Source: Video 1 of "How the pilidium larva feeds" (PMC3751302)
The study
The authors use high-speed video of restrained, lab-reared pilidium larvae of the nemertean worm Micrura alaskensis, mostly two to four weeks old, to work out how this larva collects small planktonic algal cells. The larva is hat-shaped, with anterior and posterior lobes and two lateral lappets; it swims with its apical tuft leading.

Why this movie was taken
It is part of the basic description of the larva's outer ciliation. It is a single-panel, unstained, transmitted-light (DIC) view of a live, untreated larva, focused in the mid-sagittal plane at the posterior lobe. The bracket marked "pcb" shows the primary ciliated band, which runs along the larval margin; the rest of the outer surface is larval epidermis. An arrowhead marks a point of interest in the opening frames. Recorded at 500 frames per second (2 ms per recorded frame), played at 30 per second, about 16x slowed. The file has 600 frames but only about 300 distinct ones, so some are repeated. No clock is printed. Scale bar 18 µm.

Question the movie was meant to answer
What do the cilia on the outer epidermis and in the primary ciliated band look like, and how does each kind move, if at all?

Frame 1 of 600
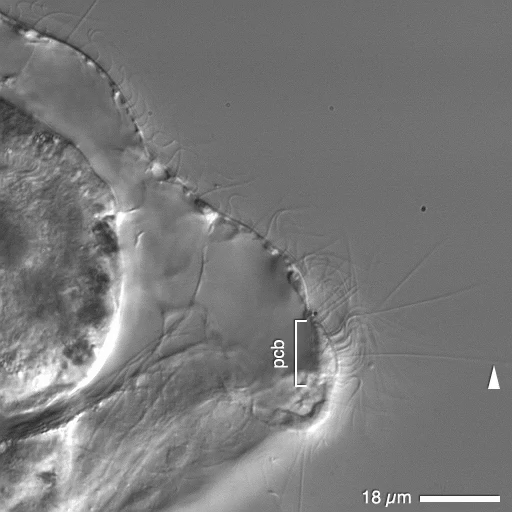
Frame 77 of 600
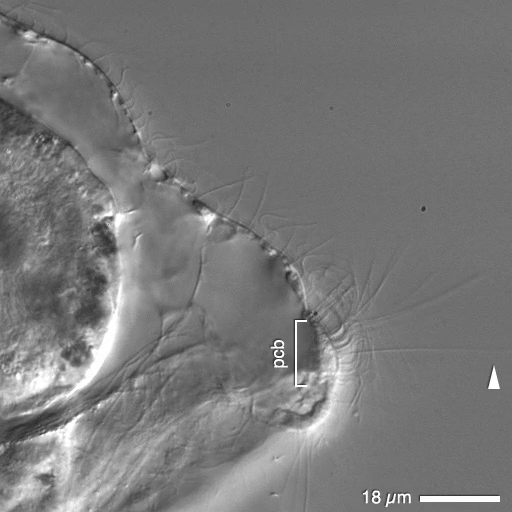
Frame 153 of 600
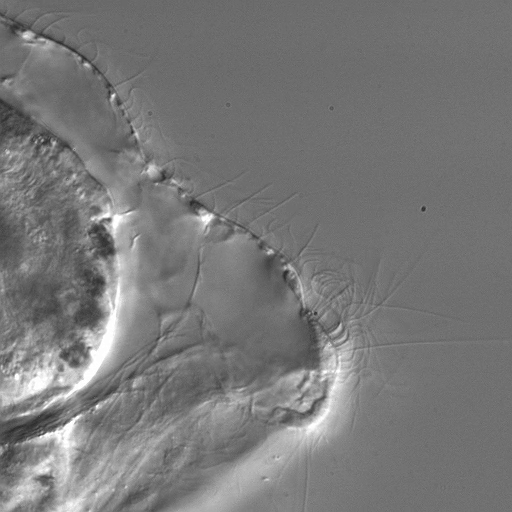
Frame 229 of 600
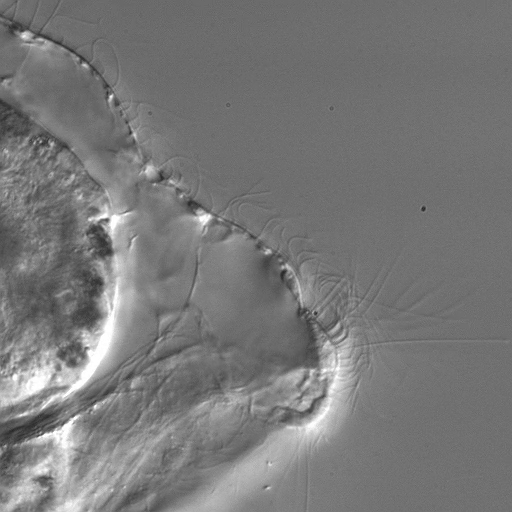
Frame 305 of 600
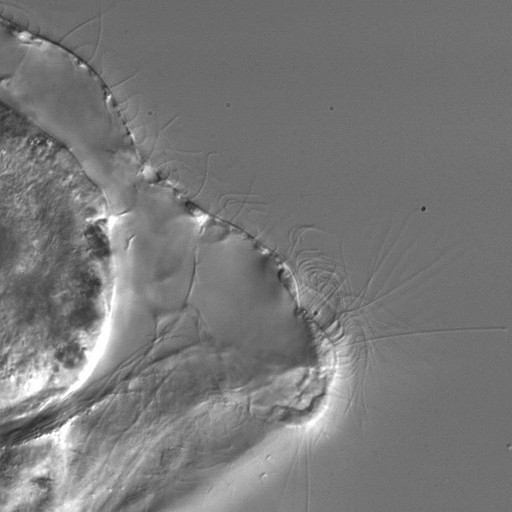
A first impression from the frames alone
The non-beating process slowly leans upstream, against the current its neighbours drive. Seen: at rest the process points slightly away from the apex in frame 1. It leans step by step toward the epidermal (apical) side until about frame 325. After each later deflection it returns to nearly that same angle (frames 411-428, 479-496, 581-599). I estimate a change of roughly 14 degrees, or about 10 µm at the tip. The lobe carrying it seems to turn only about 2 degrees. Notes 4-8 report the tilts one at a time but not this persistent shift. Inference: flow and band strokes push away from the apex, so steady drag should tilt it the other way. Candidates are a slow active change at its base or in the collar around it, pushing near the base by band cilia in their apically directed recovery strokes, slow movement of the supporting cell, or a turn out of the focal plane that only looks like a lean. A sensory cilium that adjusts its angle into oncoming water would be new here, but this is a guess.

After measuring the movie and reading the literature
Still cilium leans; its tissue bends too
In one movie of one nemertean larva, a long, still, probably sensory cilium tips about ten degrees against the current in 1.2 seconds, while the tissue it grows from also bends, so the movie cannot show that the cilium re-aims itself.

The margin of the pilidium carries beating band cilia and, among them, still cilia from collar cells thought to sense prey. The first reader saw one lean toward the apex, against the current, and asked whether it aims itself. Everything here concerns 1 process in 1 larva in 1 movie.

Tests that failed or could not be run come first. If the tissue simply carried the process, the two should move together in time. They do not: with trends removed, correlations are -0.04 to 0.34, and the process steps 4.6-5.7 degrees around frames 280-325 while the band turns 1.0-2.5. Arrested cilia, relaxed muscle, several focal depths and a second process are not available. None of four other movies gave a measurable slow lean.

The lean itself is real. The chord goes from about 2 degrees to about 11, peaking near 13 at frame 500, and raw kymographs show it. All 600 frames are distinct, so this takes 1.2 s. Band traces, and one particle, run away from the apex.

The reader's 2-degree lobe rotation is true of the epidermis (2.3), not of the band. The band surface just above the process turns 11-12 degrees in the same direction, leaving almost nothing at the process base. A known rotation was recovered within 0.4 degrees. But landmarks spanning the foot turn only 8-9, leaving 2.6-4.9; epidermis-based chords leave 3.7-6.2; and the surface just below the foot turns 1 degree or less, leaving 11-13. The band is bending near the foot, and the movie does not show which side carries the cilium.

Band strokes every 160 ms bend the shaft downstream, and it springs back. It is bowed early and straighter later. Changing load is therefore a likely source of the step, an inference. The shaft also came into focus as it leaned, so some turn in depth is likely.

The source paper plots this cilium in Fig. 1B'', with a slight apical drift and later waviness, without remark in the passages read. Its Fig. 2 shows local deformation of the band, Fig. 3D muscle reaching this margin, and Fig. 5C still cilia displaced with a moving lappet.

Conclusion: a true lean, with at least half probably from bending of the tissue beneath (60%). The argument that it must be active because the lobe barely turns fails. Active re-aiming is neither shown nor excluded (10%).

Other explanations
1) Slow active re-aiming at the base or collar. For: step not matched by the tissue, and residuals of 3-6 deg or more with most landmark pairs. Against: no residual against the surface just above the foot; the step also suits a change of load; nothing in the movie separates active from passive. 10% as the main cause.
2) Band contact and flow loading as the main cause. For: stroke-locked deflections, early bow then straightening, and a step not shared by the tissue. Against: it does not explain why the proximal segment rises about 9 deg along with the band surface. 20% as main; about 60% that it makes the step.
3) Turn in depth seen as a lean. For: distal shaft contrast doubles from about 5 to about 10 between fr 10 and 290 while body-edge sharpness is steady at 2.9-3.1, so the shaft came into the focal plane as it leaned; it could also distort tissue angles. Against: after fr 290 the undeflected tip stays near x = 501-507, yet the chord still rises by 1.6-3.4 deg. 10% as main, likely a contributor.
4) Tracking or frame artefact. Against: raw kymographs at four positions show the rise. Under 2%.

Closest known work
Nearest opened: PMC3751302 (source; passages and Figs 1-5). Same: this cilium, its kymograph with the small drift, and local deformation of band and margin. Left as new: only the measurement that the lean comes with a bend of the band at its foot, with an unexplained step, in 1 process.
PMC3555858 (opened, whole abstract): primary cilia under flow bend, rotate at the base, and may relax to a different angle. Same: rest angle may change after loading. Differs: cultured-cell cilia, no bending of the tissue below.
Search abstracts only, not opened: PMC6417731 (seastar larvae, muscle turns ciliated arms), PMC7105448 (primary cilium stiffness and basal-body motion), PMC3670813 (pilidium nervous system).

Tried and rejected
My first version said at 85% that base rotation explains most of the lean; lowered to 60% for at least half, because the timing test failed and the tissue just below the foot hardly turns. Its statement that chord and surface correlate at 0.85 reflected shared trend only: detrended r is -0.04.
Phase-correlation drift failed near the sensor dot, label and periodic texture. A free-form surface trace jumped between edges. The straight-line fit locked on a wrong inner edge (17-20 deg) in 4 of 32 row-window/time combinations. Hinge patches match poorly in their worst frames (r 0.67-0.71; medians 0.95-0.97), and the sensor dot had to be painted out. Process angles during strokes and near the arrowhead are tracing errors and were excluded. Particle tracking was crude: one particle moved away from the apex (y 359 to 415, fr 11-51), then was lost. The Video 5 tilt is by eye.

